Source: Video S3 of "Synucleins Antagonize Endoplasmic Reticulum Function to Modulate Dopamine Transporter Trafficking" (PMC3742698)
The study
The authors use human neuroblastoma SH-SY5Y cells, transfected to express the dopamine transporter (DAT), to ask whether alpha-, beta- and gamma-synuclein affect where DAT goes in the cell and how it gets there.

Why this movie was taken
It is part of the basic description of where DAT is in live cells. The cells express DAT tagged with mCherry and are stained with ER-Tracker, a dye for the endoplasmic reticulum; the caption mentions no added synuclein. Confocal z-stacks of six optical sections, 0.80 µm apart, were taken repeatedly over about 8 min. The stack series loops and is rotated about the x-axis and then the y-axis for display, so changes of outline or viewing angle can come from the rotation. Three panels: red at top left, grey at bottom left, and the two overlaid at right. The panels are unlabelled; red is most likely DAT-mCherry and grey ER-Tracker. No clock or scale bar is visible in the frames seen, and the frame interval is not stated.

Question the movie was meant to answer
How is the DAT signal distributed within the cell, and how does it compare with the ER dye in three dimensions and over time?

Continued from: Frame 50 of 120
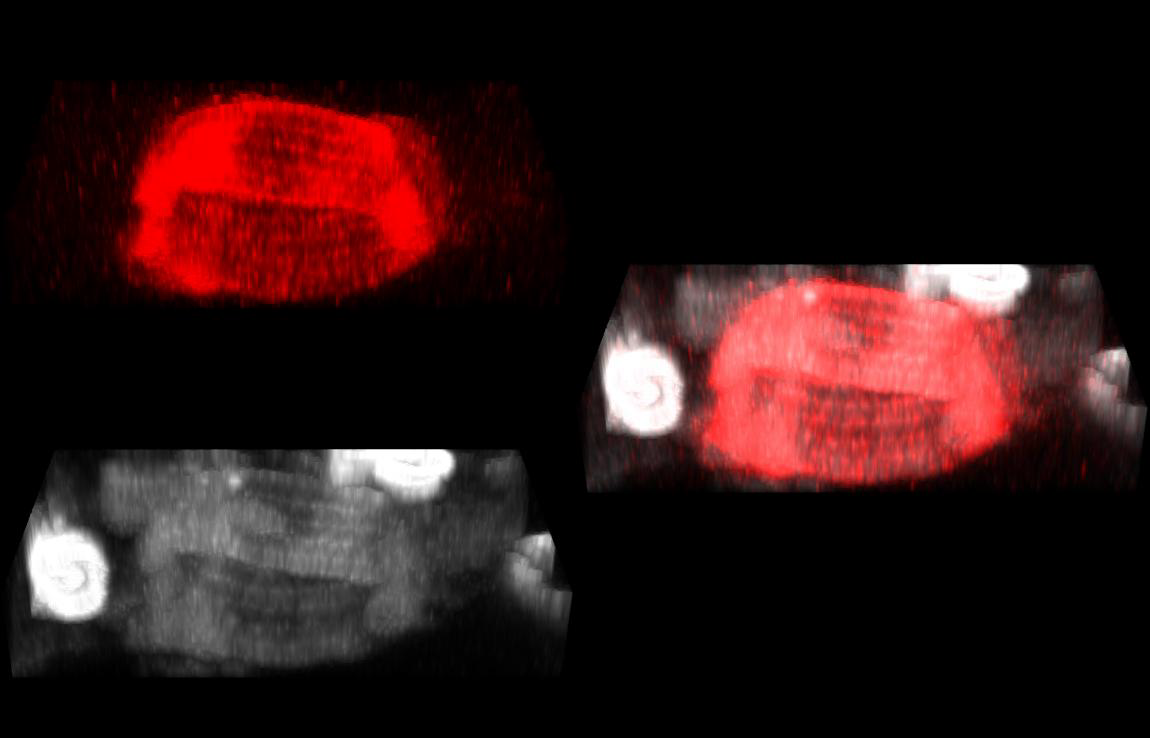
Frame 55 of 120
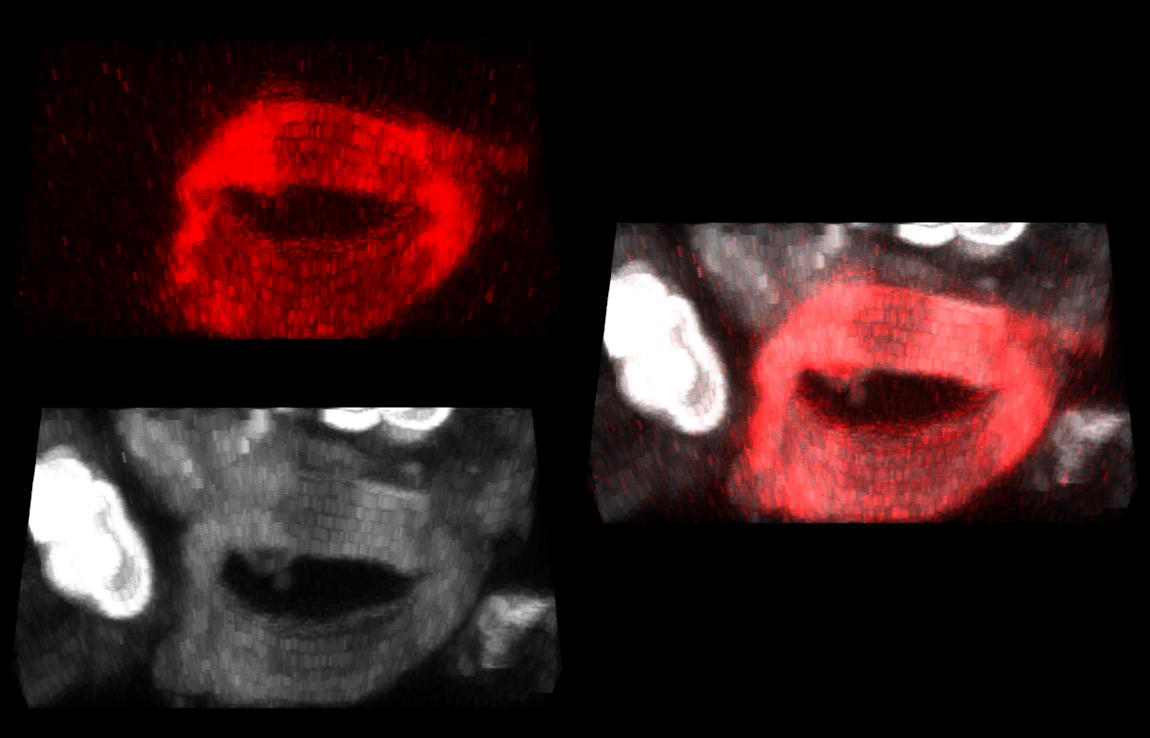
The DAT pool still sits in the ER-rich cytoplasm around the nucleus, with no visible shift toward the surface or into puncta. As the view opens, a slit nearly free of DAT-mCherry and ER-Tracker widens between two cytoplasmic walls, so the nucleus is coming into view rather than growing. The dim, speckled centres seen earlier remain within the walls on either side of this gap.

A small dye-rich lobe with weaker DAT again projects into one nuclear corner. This stack comes about three stacks, or two to three minutes, after the one that showed the rounded lobe near frame 29, and the lobe lies on the same stretch of nuclear border. It therefore supports an ER-bearing indentation or fold that persists while changing shape.

The cell's end away from the process has drawn further in, again along the axis that tilt does not shorten. Faint DAT returns in the process as the dye-rich neighbour changes from a rounded, ringed body to an elongated, lobed one. Tilt, depth and movement could all contribute to those last two changes.

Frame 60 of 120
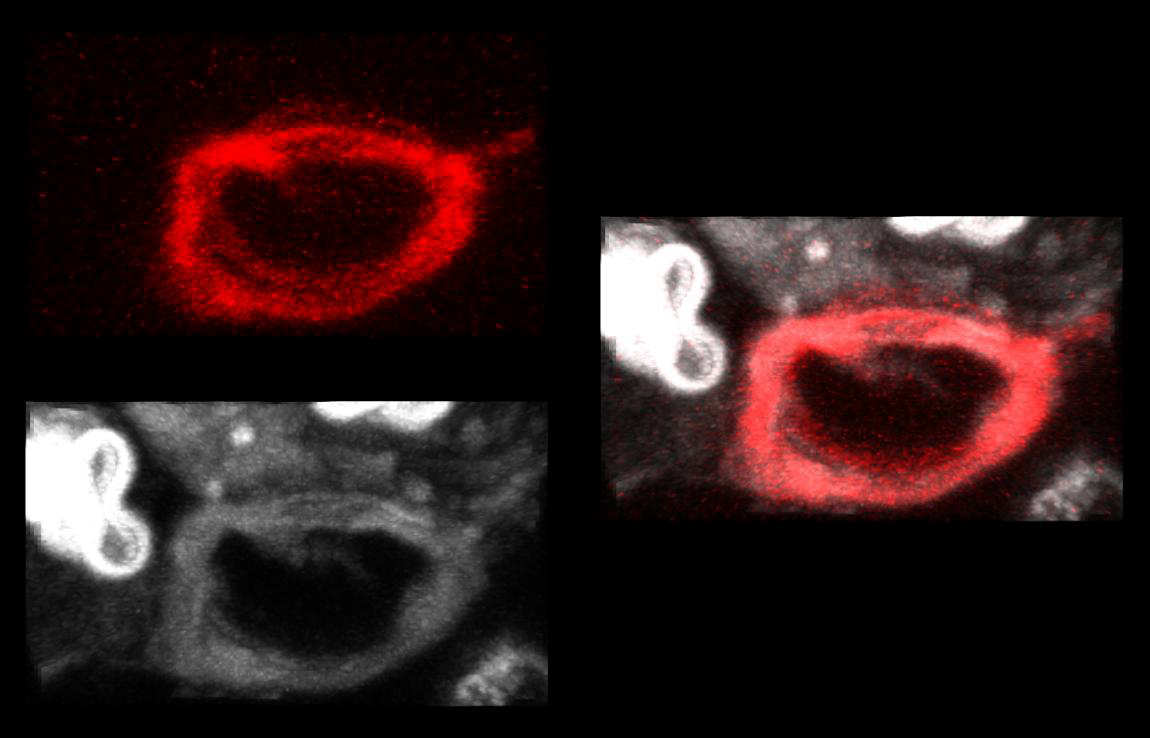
The DAT pool remains a continuous ring of ER-rich cytoplasm around the nucleus as the view becomes nearly face-on. The DAT-mCherry and ER-Tracker walls thin together while the nuclear gap widens, so projection explains the change better than nuclear growth or loss of transporter.

The process now shows as a thin strand holding DAT but no distinct ER-Tracker peak. Some transporter there may lie in post-ER carriers or surface membrane, although sparse ER could be too dim to see against the neighbour's staining. This is the last stack of a pass, so the process has thinned but has not been withdrawn.

The small nuclear lobe broadens in steps to a shoulder with faint dye strands, on the same stretch of nuclear border. The indentation therefore persists in place, but its form is not fixed. At the same steps, the dye-rich neighbour resolves into two rings and small dye puncta appear in another, DAT-poor cell; each step is a new stack, so movement and depth cannot be separated by timing. The DAT cell's edges hardly move now. No surface-directed shift of DAT is evident.

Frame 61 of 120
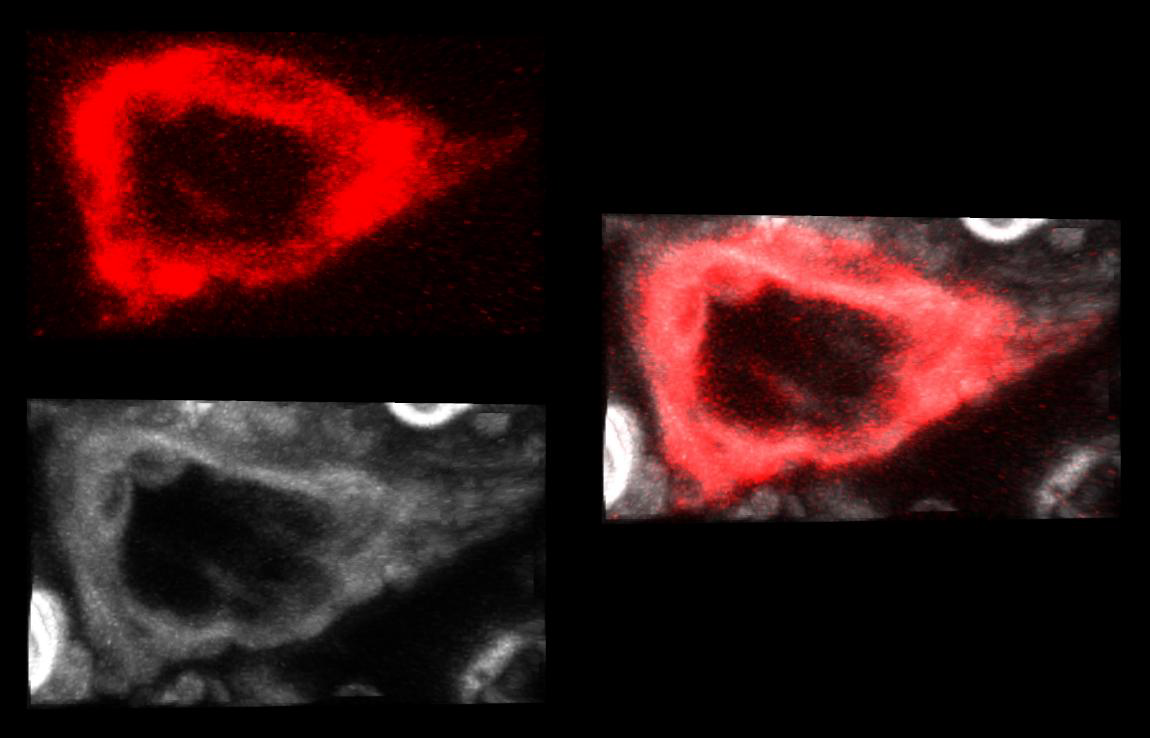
The DAT cell has not spread or made more transporter: the stack series has returned to its first time point. Because both views are nearly face-on, this jump gives the cleanest start-to-end comparison so far. Read forward in time, the cell loses its lobed corner and broad process base, its outlined area falls by about a quarter, and the nucleus, similar in size, ends up displaced toward the process by nearly half its own width. The dye-rich neighbours meanwhile broaden and shift in different directions, so sideways drift of the field cannot explain this. Focal drift in a tapering cell would narrow it from all sides, not carry the nucleus across. The cell body therefore probably pulled in its far end and moved toward the process, with some change of depth possible.

At both times DAT-mCherry and ER-Tracker share the perinuclear cytoplasm, and both dim modestly, DAT by about 20% and the dye by about 13%. This supports a persistent ER-associated pool carried along with the cell body. DAT is relatively denser toward the process and in the lower lobe, where the dye is only slightly raised, perhaps reflecting post-ER or surface transporter. A faint strand crossing the nuclear area carries both labels, probably ER over or folded into the nucleus.

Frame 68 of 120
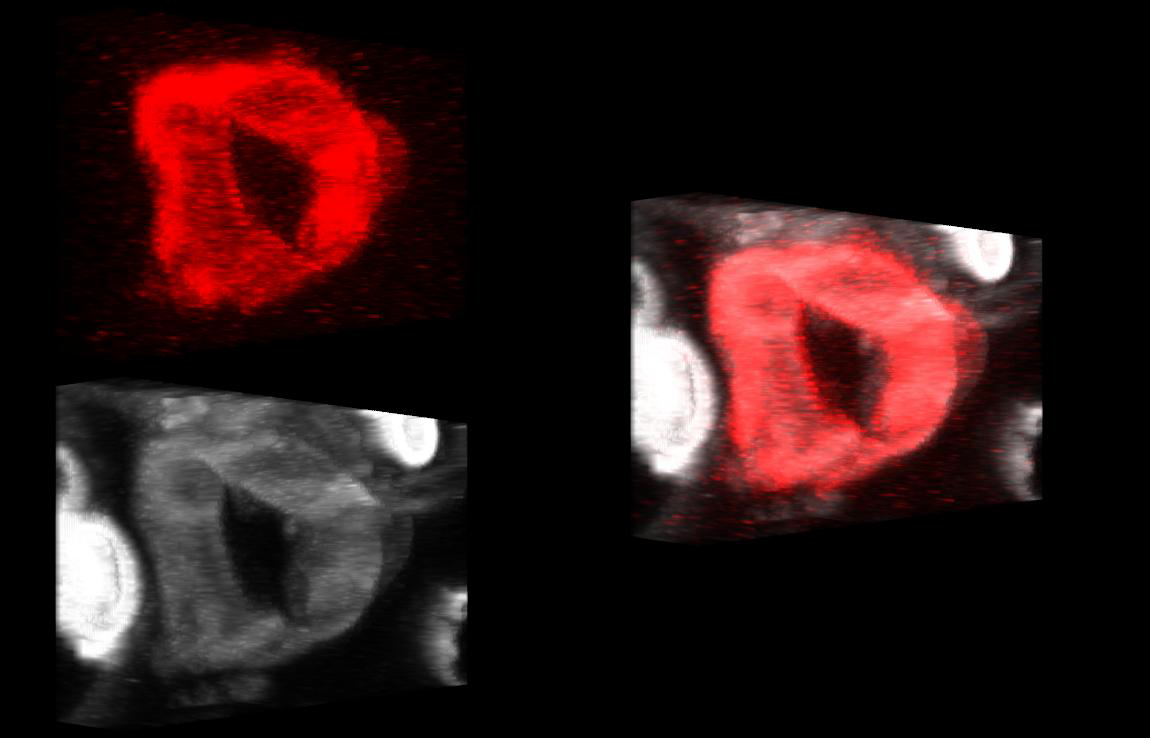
The DAT pool stays in the ER-rich cytoplasm as the view tilts sideways. DAT-mCherry and ER-Tracker together reveal a deep wall that narrows the nuclear gap to a slit, so the nucleus has probably been hidden rather than compressed. The overlap survives this second direction of tilt, strengthening the case for a largely ER-associated pool.

The DAT cell's lower corner and process recede in steps while a dye-rich neighbour swells from a partial ring into a large, nearly solid body and a second one appears above it. The dim dye-stained material between that neighbour and the DAT cell clears. These are the same early stacks in which the cell drew in its end away from the process, so withdrawal of the corner probably contributes, although the tilt now shortens this direction and a depth change remains possible.

A low-DAT, low-dye crescent is left outside the wall where the process began. It could be the process base at another depth or a small bleb. The strand in the nuclear area briefly sharpens, carrying both labels, then is lost, which fits a shallow ER-bearing fold or overlying ER. No surface-directed shift of DAT is evident.

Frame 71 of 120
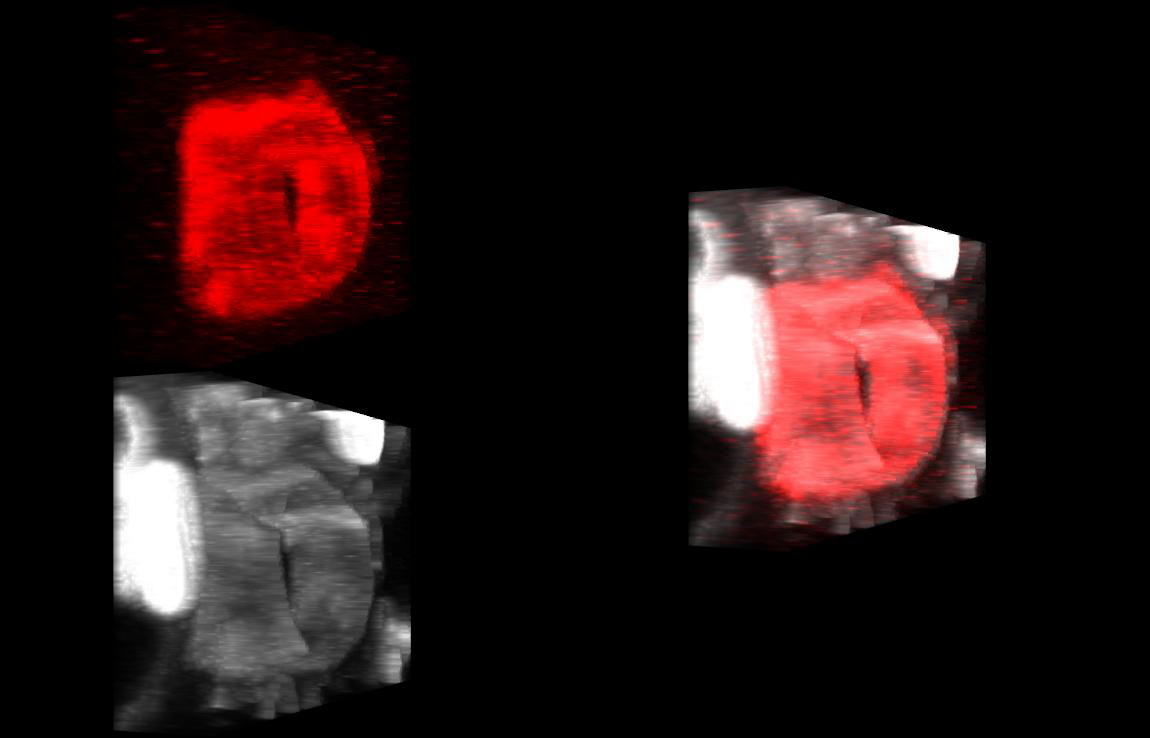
The transporter pool stays in the ER-rich cytoplasm, whose DAT-mCherry- and ER-Tracker-filled walls now almost hide the nucleus. The nuclear gap closes steadily to a thin slit with the tilt, so projection remains the best explanation.

Both labels thin together in patches of the walls. One such patch, in the upper wall, is clearest midway and then largely disappears. It is the same stack and the same wall as the label-poor patch near frame 29, now seen from another angle, so it is a real pocket in three dimensions. Mitochondria or vesicles may displace ER there, or the cytoplasm may be thin over the nucleus; in either case, DAT follows the dye. At the lower corner, a dense DAT spot persists through the tilt, and the dye there is also slightly above average, so the mismatch is small.

The faint crescent beside the wall narrows to a thin rim. In the last step, DAT-poor, dye-stained fringes appear below the cell and a dim neighbour above becomes lobed, as a new stack is shown. The bright neighbour now appears to touch the DAT cell but carries no matching DAT, so this gives no evidence of exchange between the cells.

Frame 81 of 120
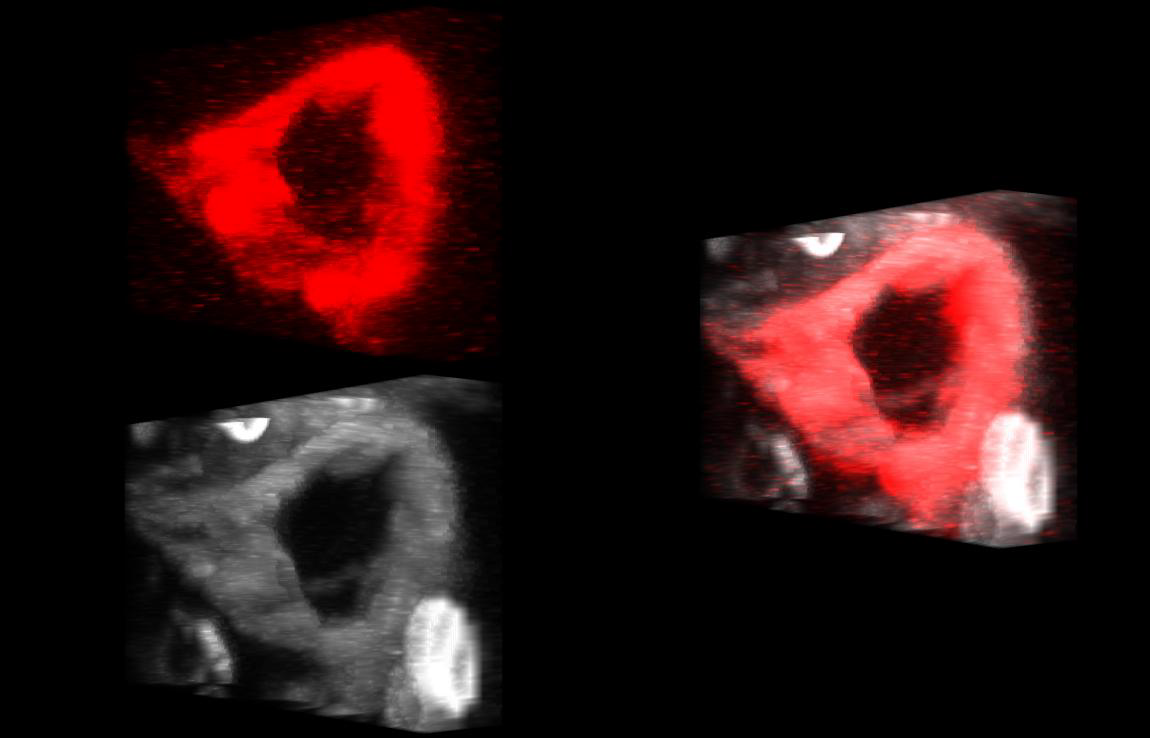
The DAT cell has not enlarged, and its nucleus has not opened up: the sudden broad collar is the stack series returning to its first time point, now seen from the reverse side. Before that jump, the view passed edge-on and a nuclear slit reappeared between two walls that both carry DAT-mCherry and ER-Tracker. With the nuclear gap visible from both faces, the transporter-rich cytoplasm probably forms a ring through most of the imaged depth rather than a thick cap over the nucleus, again favouring a largely ER-associated pool.

The faint strand across one end of the nuclear area returns, clearer in the dye than in DAT. This supports a real ER fold or overlying cytoplasm, but it is the same time point as frame 61, not evidence of persistence. DAT is dense in two outer lobes. The dye is raised to match in the one toward the process but not in the lower one, which leaves room for some post-ER or surface transporter there.

The bright neighbours cross in front of the DAT cell while its DAT outline continues behind them, so the contact noted earlier was probably projection.

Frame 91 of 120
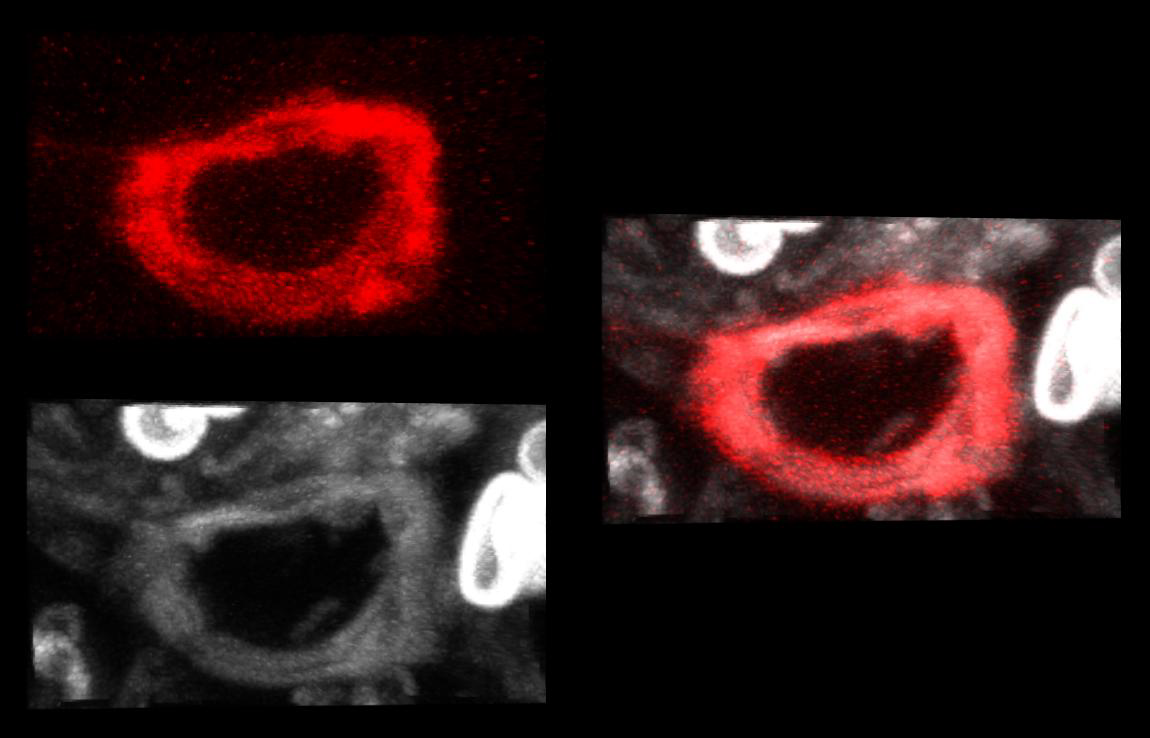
The transporter pool stays in a ring of ER-rich cytoplasm as the view opens to nearly face-on. DAT-mCherry and ER-Tracker thin together into a narrower collar around the nucleus, with no surface-directed shift. Much of the wider nuclear gap is projection, but the tapered process base and lower lobe recede in steps as neighbouring dye-rich bodies change shape. Each step is the next stack, so shared timing does not tell depth change from movement; the cell's displacement toward its process, seen earlier in unshortened views, suggests real withdrawal contributes.

The nuclear strand spans much of the gap, thins and disappears, then a shorter piece returns near the lower wall. Its return within one pass makes a passing speck unlikely. It is probably an ER-bearing nuclear-envelope fold, or overlying ER, moving in and out of the sampled depth. It carries dye and only a trace of DAT.

A label-poor pocket opens in the upper wall beside a nuclear indentation, then mostly closes; it is the pocket already seen in this stack from two other angles. DAT is dense at the lower corner, and the dye is equally raised there, so that spot gives no evidence of a separate pool. DAT still exceeds the dye along the process-side margin.

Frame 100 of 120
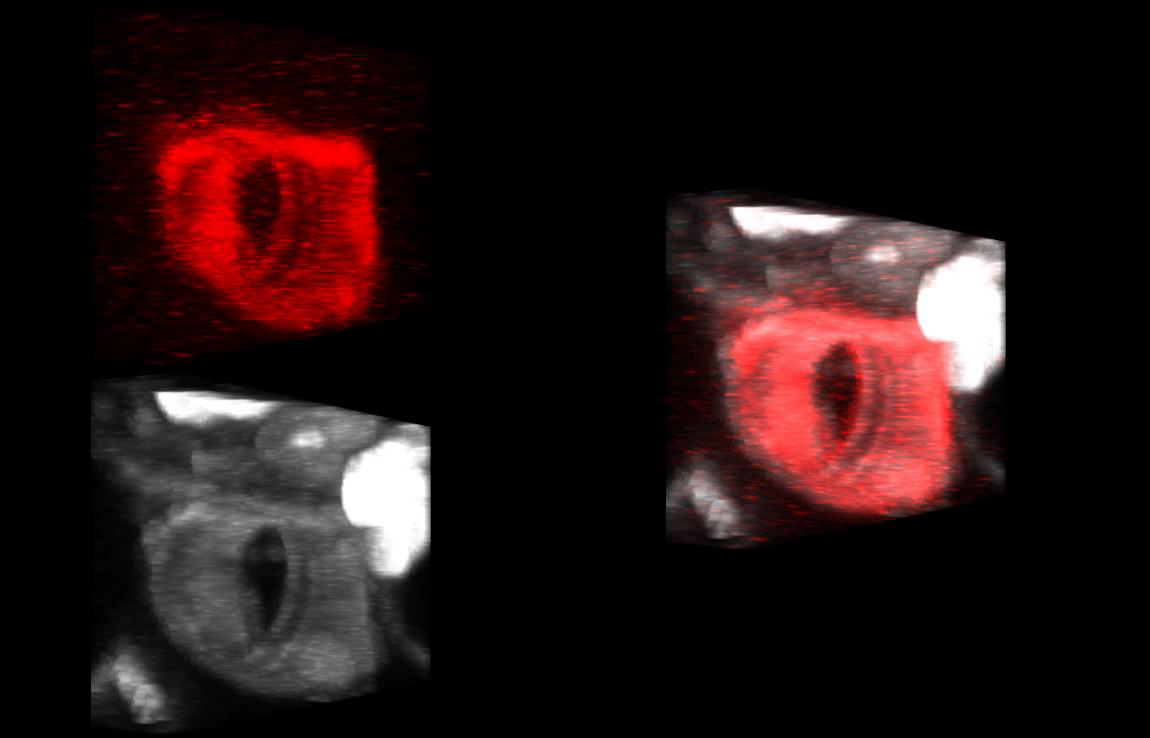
The transporter pool stays in the ER-rich collar as the view tilts toward side-on. The nuclear gap shrinks to a slit while the facing wall broadens, in DAT-mCherry and ER-Tracker alike, so the nucleus is being hidden rather than compressed. Nested arcs in that wall appear in both labels and are probably section steps, not stacked ER.

The knobbly, DAT-dense lower corner smooths out and the dye there brightens slightly, so its dense look depends on view or time and gives no case for a separate pool. DAT outweighs the dye by only about a fifth along the margin away from the process, and not along the upper margin. DAT is hardly saturated in these late stacks, so a strong surface rim should have been visible, and none is.

The nuclear strand is lost early, and the faint process fades later. Meanwhile the ringed neighbour becomes solid, and a DAT-poor neighbour resolves with a compact dye-rich core, perhaps clustered ER. These changes arrive with new stacks, and the tilt is now strong, so movement, depth and viewing angle cannot be separated here.

